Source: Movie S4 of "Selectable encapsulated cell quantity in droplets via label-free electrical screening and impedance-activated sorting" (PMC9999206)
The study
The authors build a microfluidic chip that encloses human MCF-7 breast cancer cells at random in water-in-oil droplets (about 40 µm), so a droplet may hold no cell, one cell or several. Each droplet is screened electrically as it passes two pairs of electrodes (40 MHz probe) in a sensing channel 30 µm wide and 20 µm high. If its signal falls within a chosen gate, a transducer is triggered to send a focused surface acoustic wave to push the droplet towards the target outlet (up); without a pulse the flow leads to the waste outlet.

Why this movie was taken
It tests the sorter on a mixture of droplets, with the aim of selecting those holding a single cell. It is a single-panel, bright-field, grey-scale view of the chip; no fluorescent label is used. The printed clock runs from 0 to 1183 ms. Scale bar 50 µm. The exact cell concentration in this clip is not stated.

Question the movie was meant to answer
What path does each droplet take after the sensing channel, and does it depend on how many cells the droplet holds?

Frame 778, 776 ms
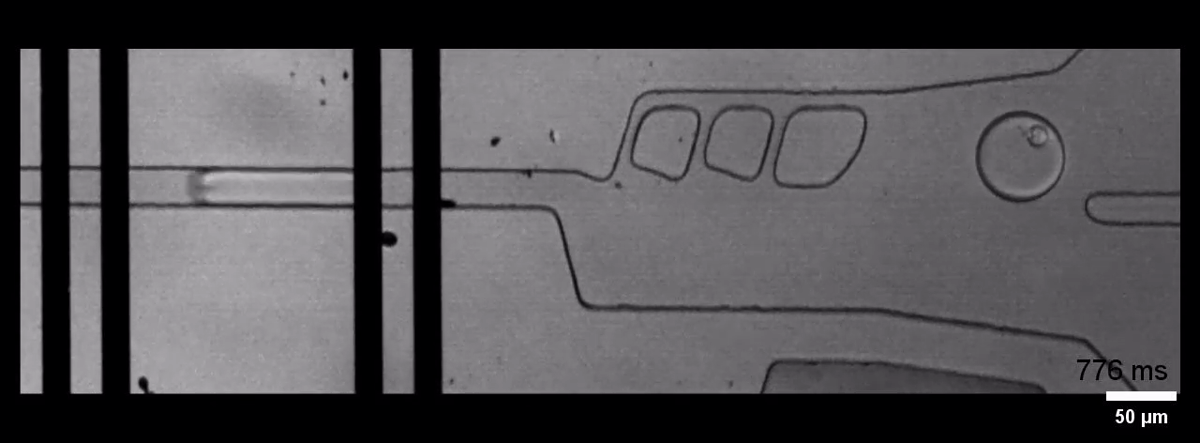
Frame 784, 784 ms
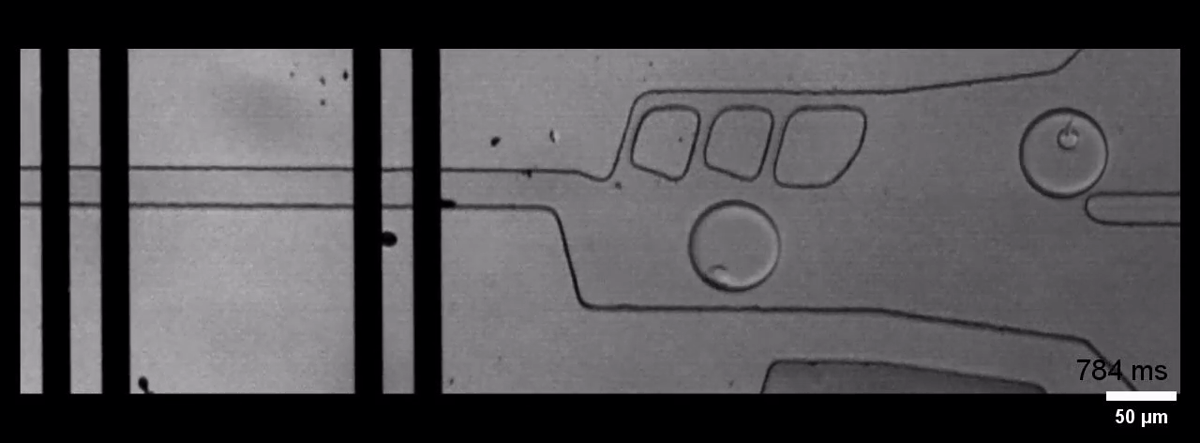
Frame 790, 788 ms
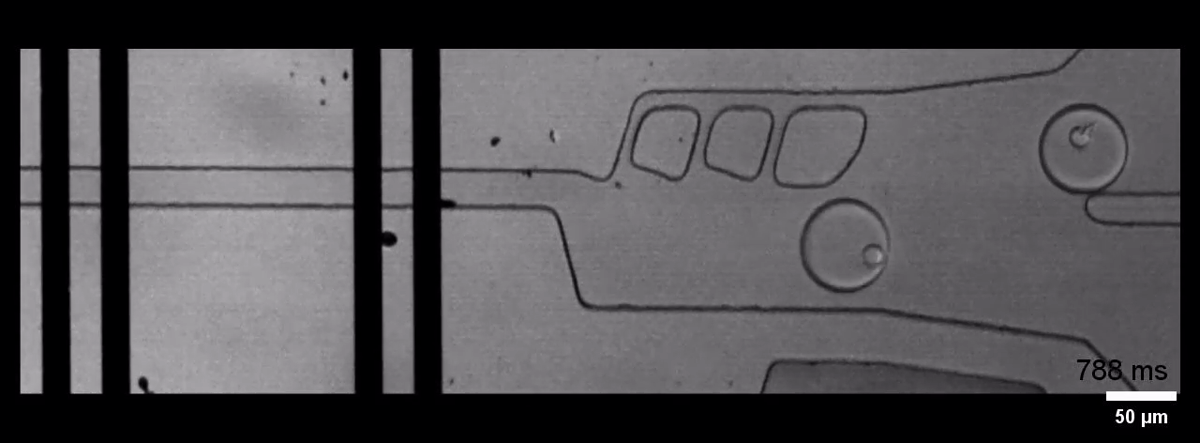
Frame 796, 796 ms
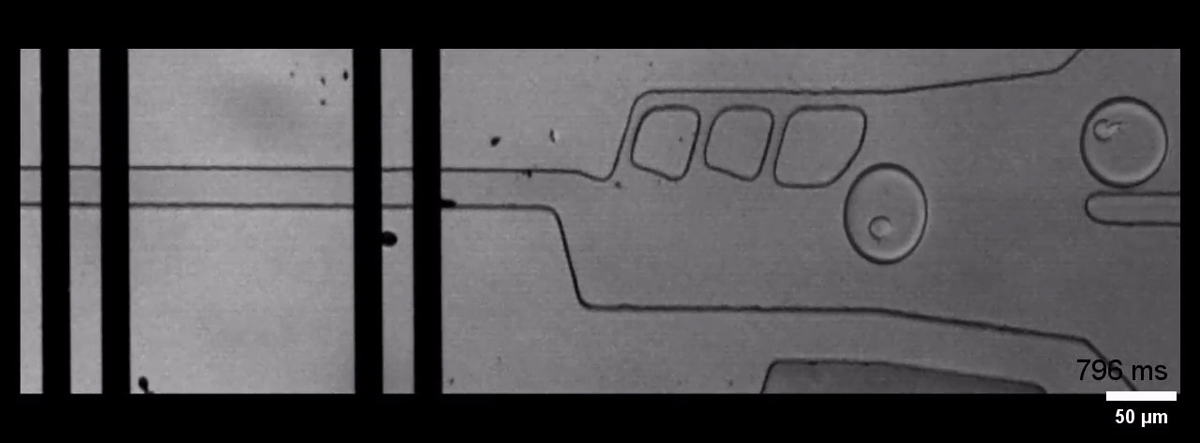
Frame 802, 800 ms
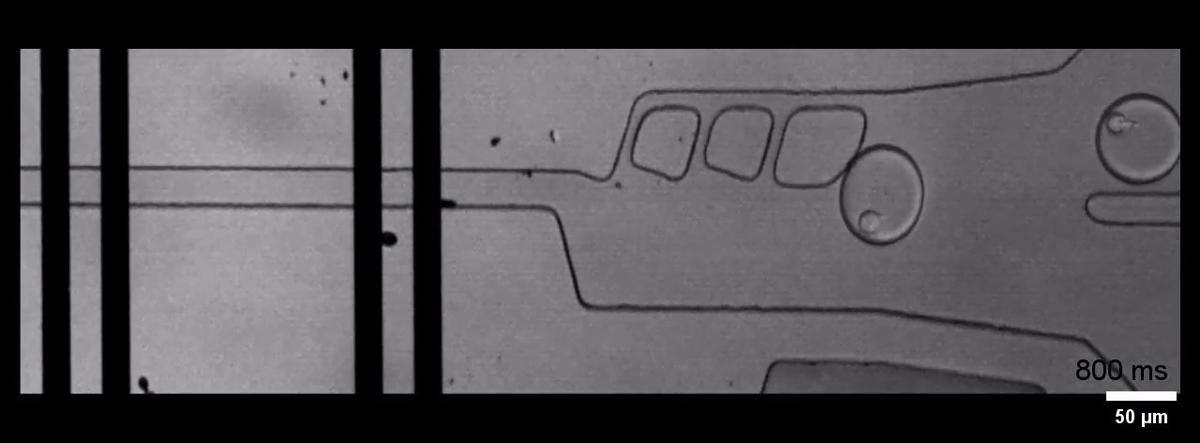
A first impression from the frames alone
A selected MCF-7 cell spins opposite to its own orbit, as if rolling along the inner interface. Seen: from about 776 to 810 ms the fringe swings from the cell's upper rear through up, upper front and front to pointing down, a clockwise turn of roughly 200 degrees or more. Over the same time the cell travels over the top of the droplet from the upper front to the upper rear, which is counterclockwise. A cell carried by solid-body rotation would spin and orbit in the same sense. Established: a particle in shear beside a slower surface turns with the local vorticity, as in rolling. Inference: the cell is probably rolling in a shear layer under the droplet interface, so its surface sees more shear than its slow drift suggests. The notes describe circulation but treat the fringe only as evidence of an attachment, not as a spin marker.

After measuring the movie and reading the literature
Trapped cell turns with its droplet's eddy
A cell with a visible tag seems to spin against its path around the droplet, but it is really circling a smaller eddy in the droplet's upper half, and over one lap it turned about once, the same way as that eddy.

What could not be tested comes first: the flow was not imaged, depth is not resolved, and only one cell carries a fringe clear enough to measure over a lap. The cause below is therefore inferred from how cells move.

The first reader saw a cell with a ragged fringe turning clockwise while it drifted counter-clockwise over the top of its droplet, and took this as rolling under the interface. The description holds. Between frames 777 and 811 the fringe turns about 235° clockwise while the cell's bearing from the droplet centre increases by up to 95° counter-clockwise.

The paradox comes from the starting frame and the centre chosen. Fourteen milliseconds earlier the same cell was running forward along the top interface. Joined together, the path is a closed clockwise loop inside the upper half: forward at the rim, backward through the interior. Over that lap, frames 763-805, the cell goes round the loop centre by 359° and the fringe turns 342° in the same sense. Spin and orbit agree once the orbit is referred to the eddy. They are not locked at each instant (correlation 0.47), and within 777-811 the fringe turned 45° more than the loop, so rim shear may add to the turning.

Other cells follow the same kind of path in 5 of 6 droplets holding one intact cell: 4 of 4 in Movie S4, 1 of 1 in S2 and 1 of 2 in S3. The exception ran forward at the rim and then parked near the rear. A cell in the lower half runs the mirror-image lap. Two of two doublets turn clockwise in the upper half (122°, 142°), then reverse (112°, 115°) on entering the lower half. This is supportive but not decisive, since doublets lie along the curved rim for much of the turn; in the interior they turned clockwise by only about 39° and 22°.

The best-supported account is transport by a pair of counter-rotating eddies, probably driven by oil passing the droplet. The reader was right that the spin has the sense of local vorticity, but a rolling layer is not needed as the main cause.

The source paper, all six figures and the supplement's text mention no circulation or spin. The phenomenon is established: PMC8304737 describes a cell orbiting elliptically in one of two droplet vortices while spinning; PMC11536124 uses such vortices to rotate cells; PMC7782531 simulates laps and crossings between eddies, with the opposite circulation sense. What is left is a spin-per-lap figure from one cell and two doublets that reverse: an ordinary result.

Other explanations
(a) Rolling in a thin shear layer under the interface (first reader): same sign of vorticity, and not excluded as a contributor; turning is fastest at the rim (763-769), and in 777-811 the fringe turned 45° more than the loop. But the cell keeps turning clockwise on the inner limb (frames 785-797, body 12-15 px above the midline), well away from the rim. As main cause about 0.07.
(b) Whole droplet rotating, or rolling on the divider tip: the cell's path reverses direction inside the droplet and the mirror droplet laps the other way. About 0.02.
(c) Acoustic streaming or torque: the fringe already turned clockwise, by eye, at 737-747 before the droplet was displaced, and the doublets show no pulse displacement. About 0.02.
(d) Out-of-plane tumbling or optical halo: the fringe keeps roughly 20 px length on the inner limb and passes through every quadrant. Tilt near the rim (763-771), where the seeded tracker is also poor, cannot be excluded. About 0.03 for the sense of turning.
(e) Spliced or repeated frames: none in 737-829.

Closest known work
Nearest: PMC8304737 (opened). MCF-10A cell in a water-in-oil droplet under high-speed video; viscous traction makes two symmetric vortices, and the cell repeatedly follows an elliptical orbit while spinning about its centre, faster farther from the droplet centre. Same phenomenon. Left as new here: a visible spin marker giving about one turn per lap in one cell, and doublets changing turning sense between halves.
PMC11536124 (opened): oil shear makes microvortices that spin cells in trapped droplets; angular velocity estimated from Hadamard-Rybczynski recirculation time. Same mechanism, stationary droplets, far slower.
PMC7782531 (opened): simulated cores lapping in two counter-rotating eddies and crossing between them. Same topology, but opposite circulation sense (backward near the interface), and liquid cores.

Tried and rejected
Unseeded automatic fringe angle: failed because the dark cell outline dominated; seeded version gives sense and net turn only. First tracker returned no output; lighter version used. First velocity-profile tracker found no usable S2 cell; redone with a dark-cell detector and per-droplet counts. Its marks on in-focus S4 cells can sit several px off the body. Track 10 proved to be an empty droplet and track 13 a faint, diffuse object the tracker could not hold; neither is counted, though both entered the pooled S4 figures of a check, which I no longer rely on for S4.

